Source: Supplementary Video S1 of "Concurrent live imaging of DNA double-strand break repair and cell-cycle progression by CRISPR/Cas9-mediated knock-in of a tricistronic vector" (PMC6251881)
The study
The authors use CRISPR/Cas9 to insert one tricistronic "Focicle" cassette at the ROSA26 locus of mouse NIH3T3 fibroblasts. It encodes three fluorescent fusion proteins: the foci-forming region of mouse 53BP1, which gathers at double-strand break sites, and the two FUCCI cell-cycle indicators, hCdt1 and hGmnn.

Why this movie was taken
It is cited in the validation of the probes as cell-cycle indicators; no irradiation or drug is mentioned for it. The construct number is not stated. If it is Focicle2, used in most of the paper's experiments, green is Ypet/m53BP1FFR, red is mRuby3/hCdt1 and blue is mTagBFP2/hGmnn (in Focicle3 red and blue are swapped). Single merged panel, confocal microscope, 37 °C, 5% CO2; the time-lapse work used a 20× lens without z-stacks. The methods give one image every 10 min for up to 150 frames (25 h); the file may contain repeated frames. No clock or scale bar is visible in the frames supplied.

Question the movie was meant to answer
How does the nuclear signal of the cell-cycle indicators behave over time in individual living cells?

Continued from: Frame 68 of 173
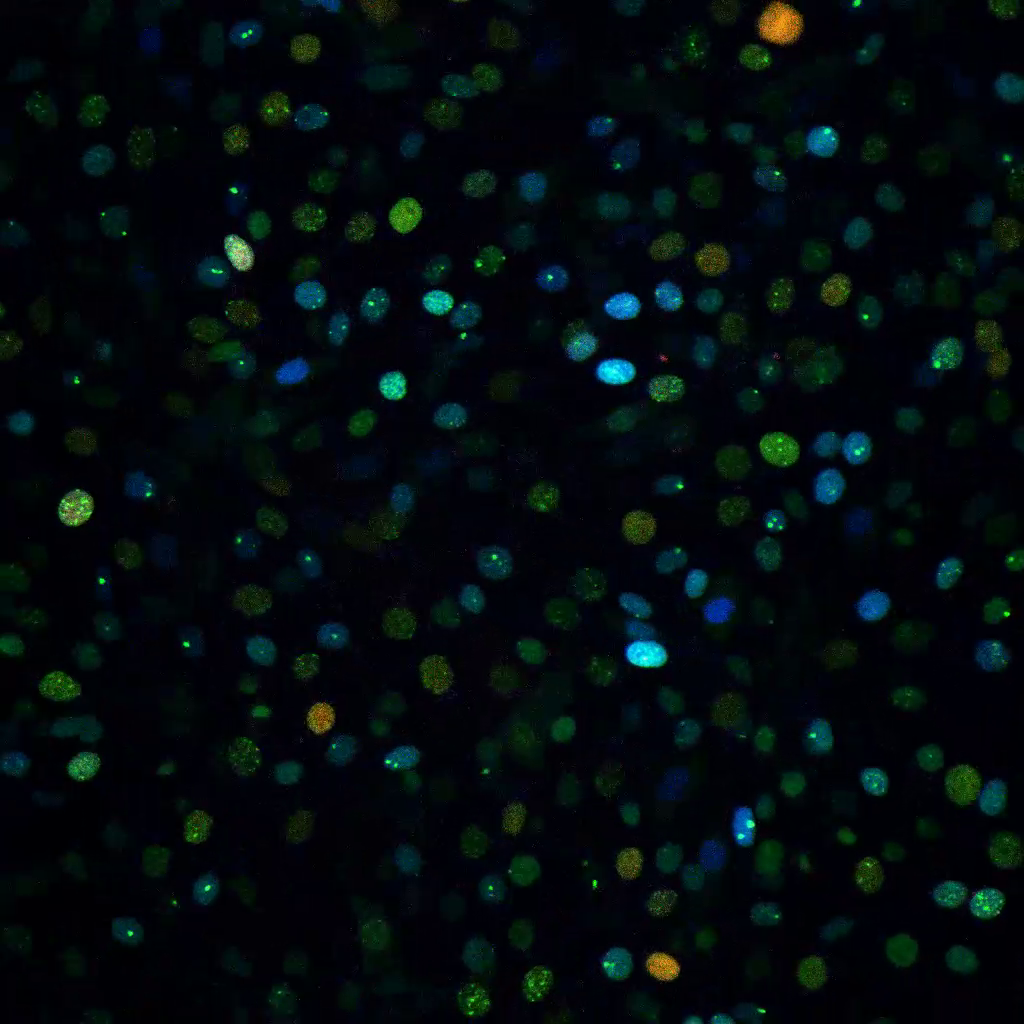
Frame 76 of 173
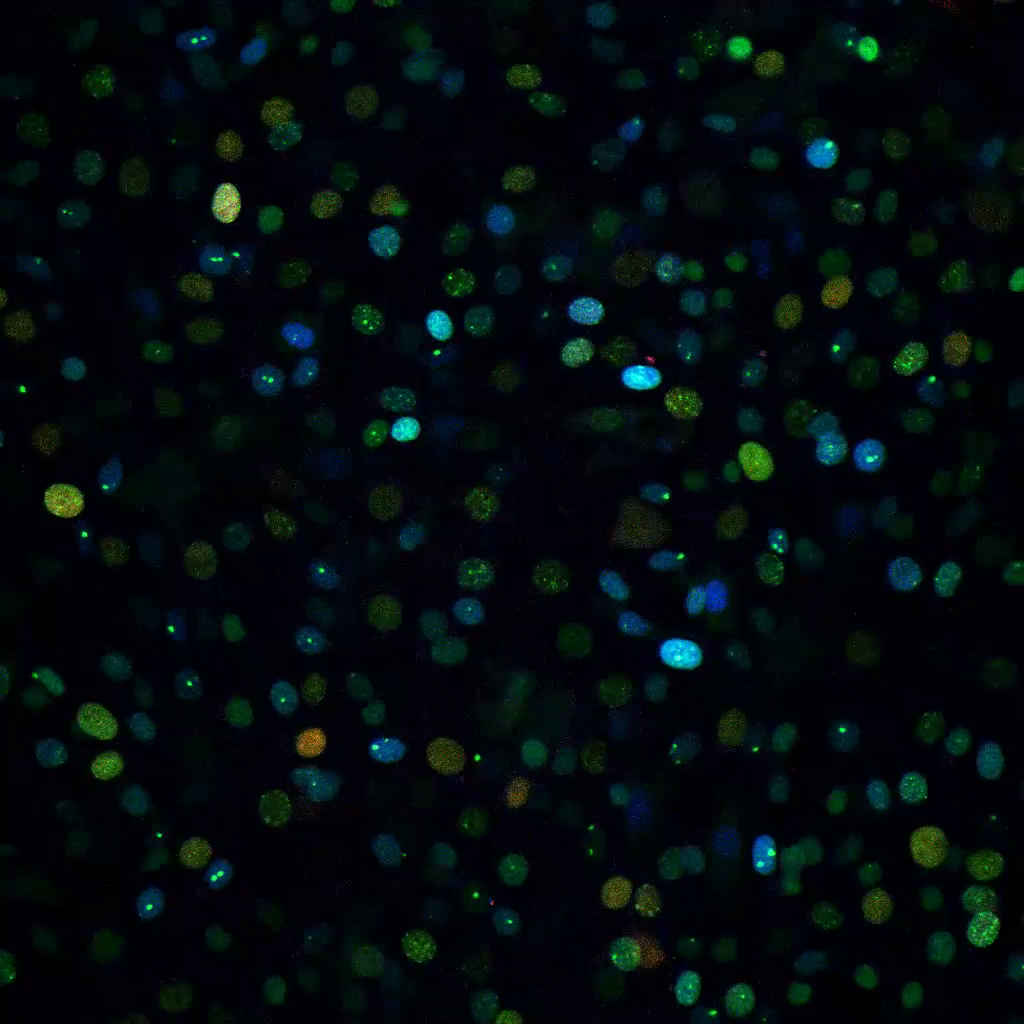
The brightest Geminin-positive cell completes its mitosis, about 8-9 h after this formerly Cdt1-rich nucleus first showed clear Geminin. In one frame its large rounded body gives way to two compact 53BP1-bright nuclei. A halo of Geminin lingers around both, then disappears, as though the last of it sits in cytoplasm while APC/C finishes its destruction. The sisters move apart without clear foci or Cdt1. The 53BP1 probe is probably being concentrated again inside newly sealed envelopes.

Other cells reach the preceding step. Three Geminin-positive nuclei stay compact, then abruptly become broad, dim, Geminin-positive bodies, one angular like a cell outline, as expected if their envelopes open. A fourth disperses earlier and probably leaves two small, weak nuclei, though I cannot follow that pair securely.

The two strong dual-positive nuclei keep losing Cdt1 relative to Geminin without dividing, and the one that was speckled becomes smoother. This supports continuing S-phase progression; its small foci may resolve or disperse as replication proceeds, although a focus shift could also hide them.

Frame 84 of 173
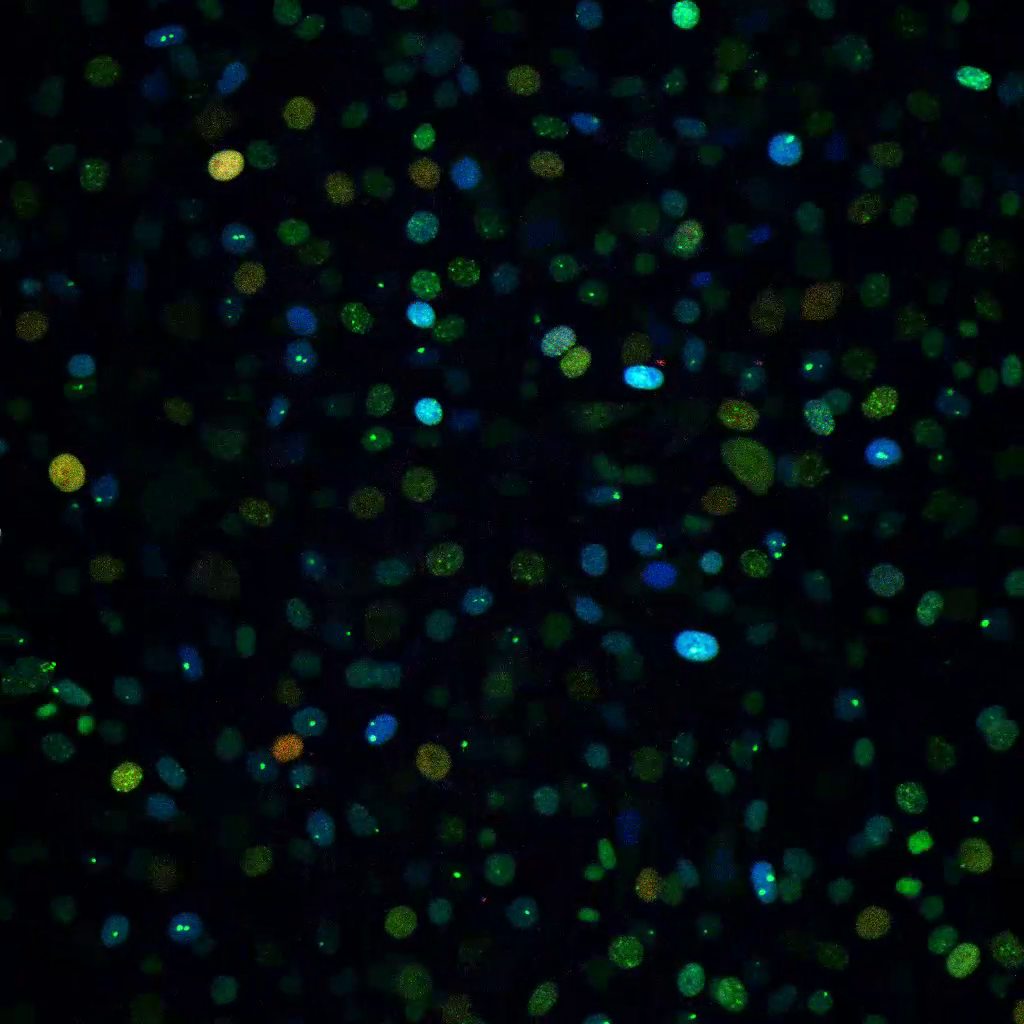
Several Geminin-rich cells reach mitosis in turn, and each again shows dispersal before Geminin loss. One near the lower right abruptly turns from a compact nucleus into a broad, angular, Geminin-positive body, then within about 20-30 min at the nominal interval is replaced by two small 53BP1-bright nuclei lacking visible Geminin; another at the left margin probably does the same. A bright nucleus holds its shape until the last frame, then enlarges and dims in one step, so its envelope has probably just opened. The angular mitotic body noted before gives way to two small, dim 53BP1-containing nuclei, its probable daughters.

The widely separated sisters from the last bright division now both show a slight Cdt1 gain, extending the delayed G1 rebuilding.

Two touching dual-positive nuclei diverge: one has lost most of its Cdt1 while the other keeps much of it, and neither divides. A third, strongly Geminin-positive nucleus sheds its remaining Cdt1. The exchange thus advances cell by cell, as expected if each nucleus times its own S-phase entry.

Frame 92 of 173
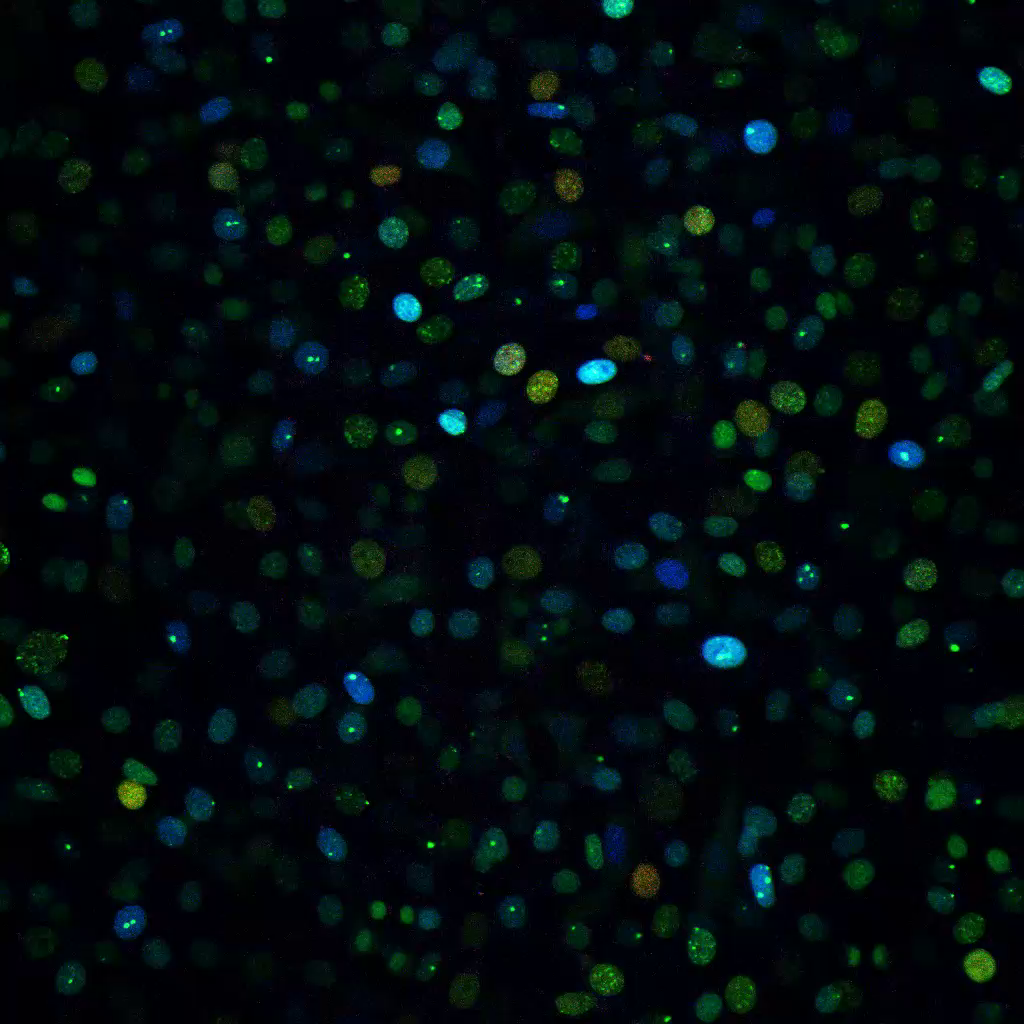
The two strong nuclei followed as dual-positive for several hours now reach division one after the other. The one near the left margin spreads abruptly into an angular body, rounds up still holding Geminin, then gives way to two small 53BP1-bright nuclei about 30 min later at the nominal interval. The other, the brightest, stays compact a little longer, shows a brief halo of Geminin, then fills a rounded body for about 20 min. By the last frame that body has shrunk and lost most of its Geminin beside a fainter remnant, so it is probably leaving mitosis. Its Geminin had first become clear about 7 h before.

The Geminin-positive cell whose envelope had probably just opened is replaced, after about 20 min, by two small 53BP1-bright nuclei that drift apart and dim somewhat, still without clear Cdt1. Two further cells toward the lower right disperse and leave similar pairs. A strongly Geminin-positive, 53BP1-poor nucleus also disperses into a haze, but I cannot trace its daughters.

The lagging member of the once-touching dual-positive pair loses about a third of its Cdt1 without dividing, consistent with SCF-Skp2 clearing Cdt1 on each cell's own schedule. Large 53BP1 foci persist in many Cdt1-rich nuclei.

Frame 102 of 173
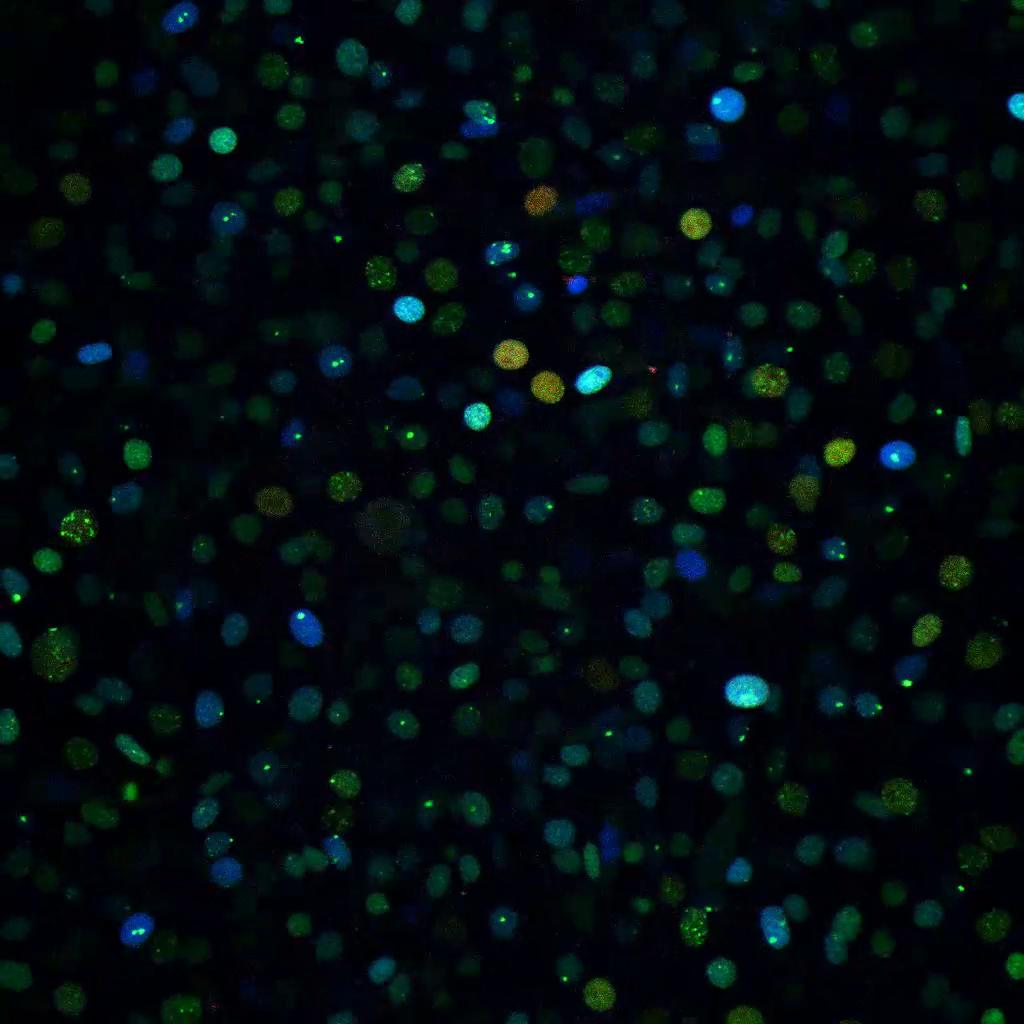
Mitotic exit and S-phase entry keep resetting the indicators on different time scales. In the central field, a speckle-poor Geminin-positive nucleus abruptly disperses into a broad haze, then two small 53BP1-containing nuclei without visible Geminin replace it about 20-30 min later at the nominal interval. A bright one at lower left holds its shape, spreads into an angular body, then gives way to a compact 53BP1-bright bar, probably daughters just re-forming nuclei. Another central nucleus has only now swollen into a faint disc, so its envelope has probably just opened.

The brightest Geminin-rich cell has finished dividing at upper left. Its two daughters already show Cdt1 when their nuclei first become distinct, unlike earlier daughters that took an hour or more. Their mother still held more Cdt1 before mitosis than other dividing nuclei, so this early signal is probably inherited and re-imported rather than newly made.

The two neighbouring dual-positive nuclei shift further toward Geminin without dividing, and the speckled one becomes smoother. This fits S-phase progression with resolving or dispersing 53BP1 foci, though focus could contribute.

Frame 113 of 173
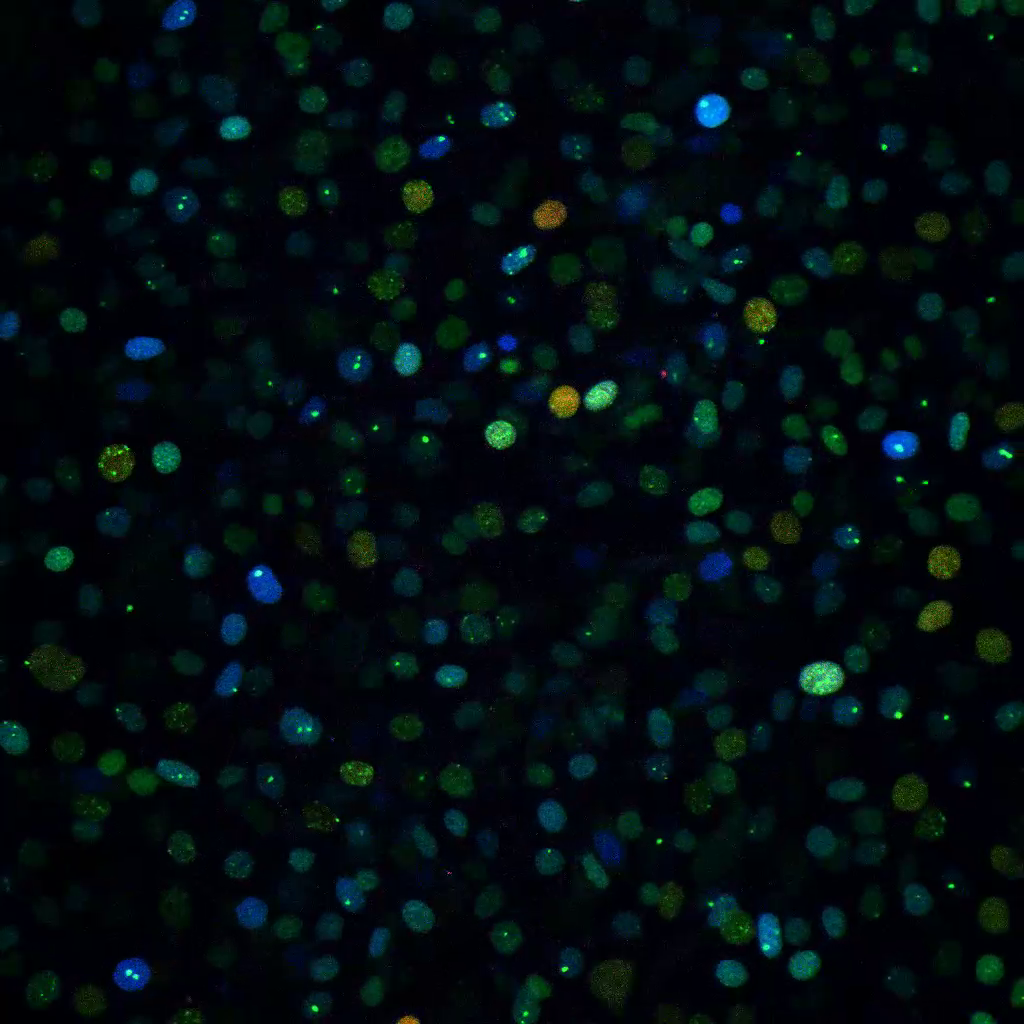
Both cycle switches fire again, and S-phase entry is now clearest in three of the strongest Cdt1-positive nuclei, two near the centre and a larger one toward the lower right. The larger one and the central one nearest it are sisters, the daughters of the movie's first division, born about 15 h earlier. Now far apart, they lose half their Cdt1 within about 10 min of each other while Geminin rises, as if the time to S phase was set at or before their birth. The other central nucleus, daughter of a later mitosis, switches as well. SCF-Skp2 is probably clearing Cdt1 as replication starts. Both central nuclei become more finely mottled with 53BP1, which may reflect replicating chromatin rather than breaks; the larger one was already mottled.

Of the two neighbouring Geminin-rich nuclei followed through their exchange, one enlarges and dims, then leaves a small 53BP1-bright daughter; I cannot see its sister. Its Geminin had first become clear about 5 h earlier. Its neighbour stays compact and becomes more Geminin-rich, so adjacency does not synchronise them. Two Geminin-rich cells to their right disperse into hazes, then yield 53BP1-bright daughter pairs lacking visible Geminin within about 20-30 min at the nominal interval. One near the lower edge has just dispersed.

A previously speckled Geminin-positive nucleus becomes smoother, fitting progression toward G2, while large foci persist in Cdt1-rich nuclei.

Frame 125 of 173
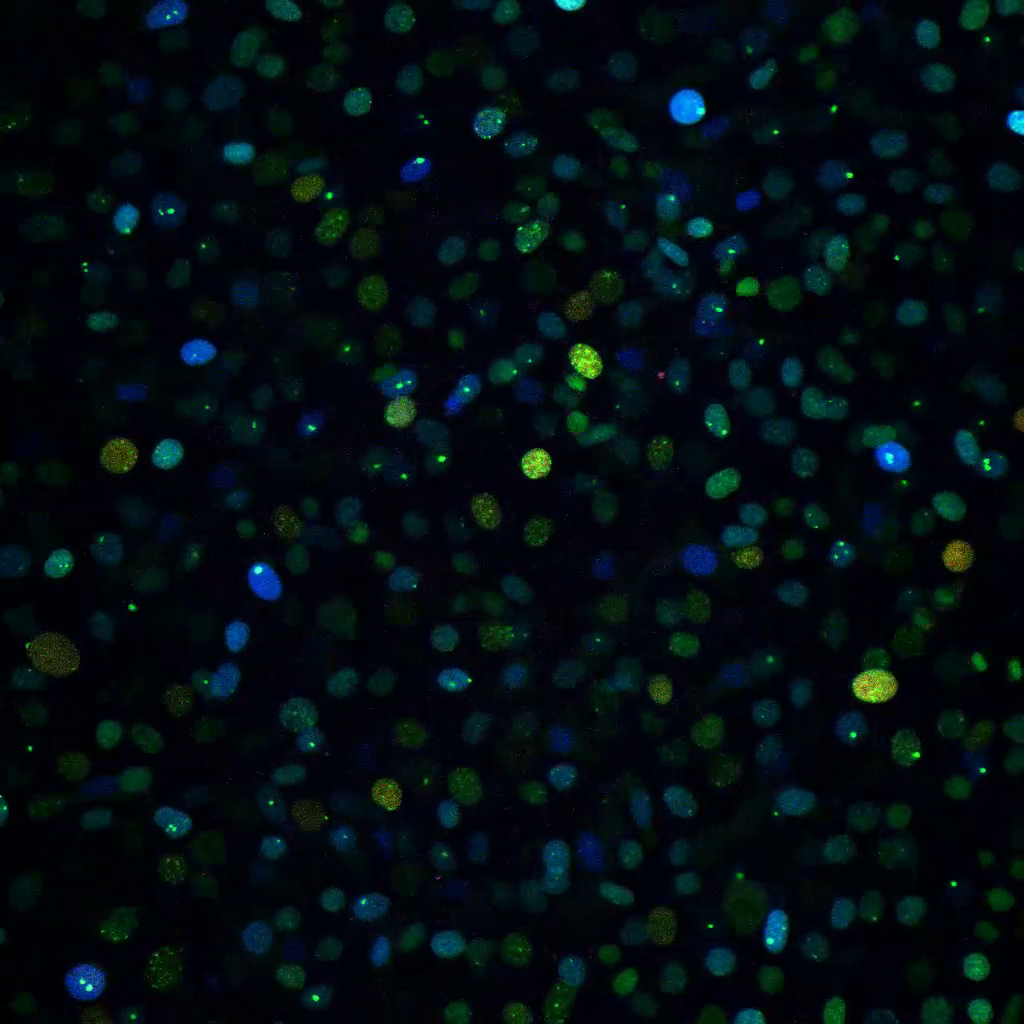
The three strong Cdt1-positive nuclei that had begun to switch now complete most of their S-phase entry. Over somewhat less than two hours at the nominal interval, the central pair and the larger one toward the lower right lose nearly all visible Cdt1 while Geminin climbs, staying whole and mottled with 53BP1. The two first-division sisters stay in step: Geminin overtakes Cdt1 in both at about the same time although they lie far apart. This fits SCF-Skp2 clearing Cdt1 while APC/C-Cdh1 remains off. A paler Cdt1-positive nucleus to their left, the sister of the other central one, follows about an hour later. Other Cdt1-rich nuclei, several with large foci, hold their state, so this is not a field-wide loss of signal.

The Geminin-rich cell touching one of the switching nuclei instead divides, about 7-8 h after its own Geminin became clear. It stays compact, abruptly spreads into an elongated cell shape, rounds up still Geminin-positive, then leaves two small 53BP1-bright nuclei without visible Geminin, on opposite sides of its former position. Neighbours thus cross different boundaries independently, whereas sisters stay close in phase. Several other Geminin-positive cells disperse too; one leaves a clear 53BP1-bright daughter, but its sister is uncertain.

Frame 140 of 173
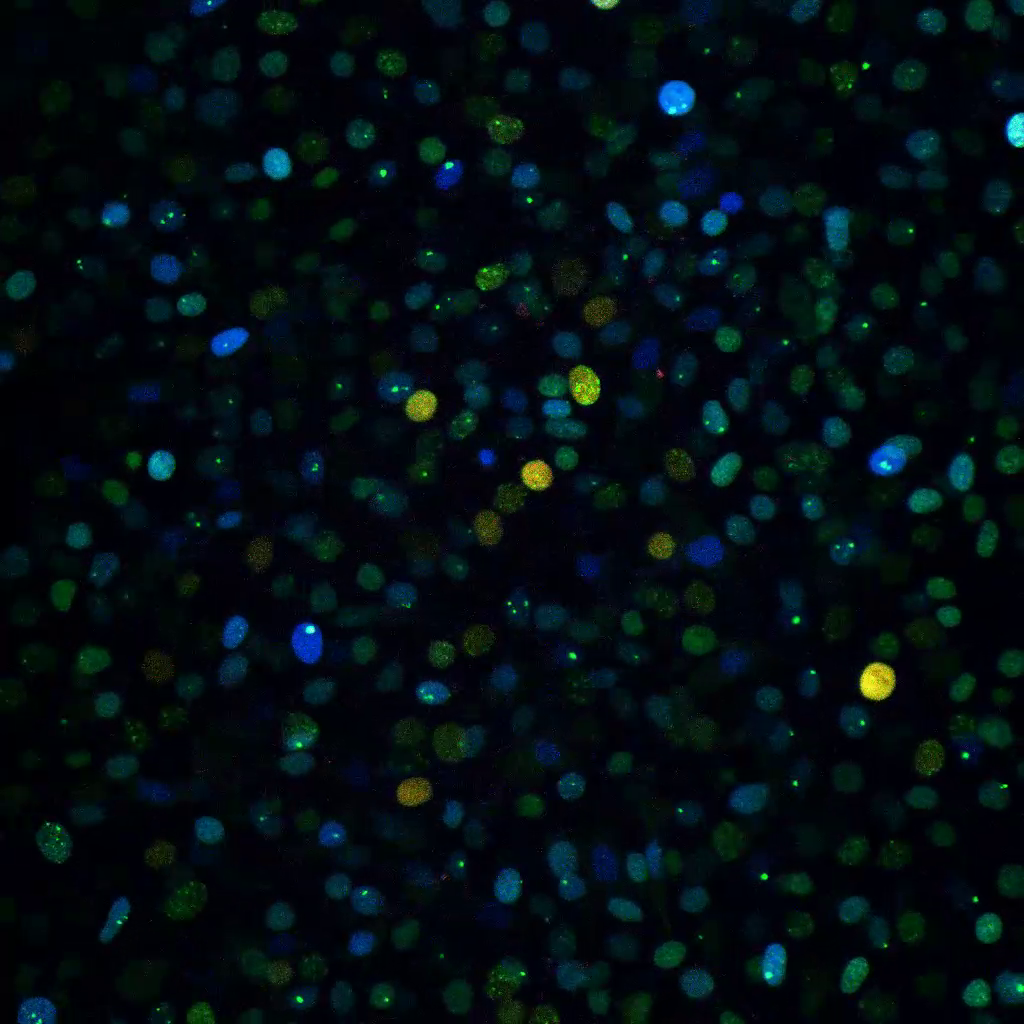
The strongest S-phase entrants now look well past the switch. The two central nuclei and the large one toward the lower right keep gaining Geminin relative to 53BP1 probe, as expected while APC/C-Cdh1 stays off. The large one becomes almost smooth, the central two less so. A formerly dual-positive nucleus left of them loses its remaining Cdt1 without dividing.

Other Geminin-positive cells, one near the right edge and two near the left, spread into hazes and disappear. The right-hand cell probably leaves the two small 53BP1-containing nuclei now nearby.

Not every dual signal is a transition: a Geminin-positive nucleus passes across a Cdt1-rich neighbour, briefly mixing both indicators, then emerges on its other side with both states intact.

An elongated Cdt1-rich patch in the centre proves to be two overlapping objects. It separates into a focus-bearing nucleus and a small, round, 53BP1-poor body that moves away, the same kind of body that lay beside this nucleus hours earlier. It keeps its size and Cdt1 signal, so it may be a condensed, dying nucleus or a small fragment rather than a product of division. A brilliant Cdt1-rich nucleus migrates while keeping its single large focus, again suggesting a stable 53BP1 compartment.

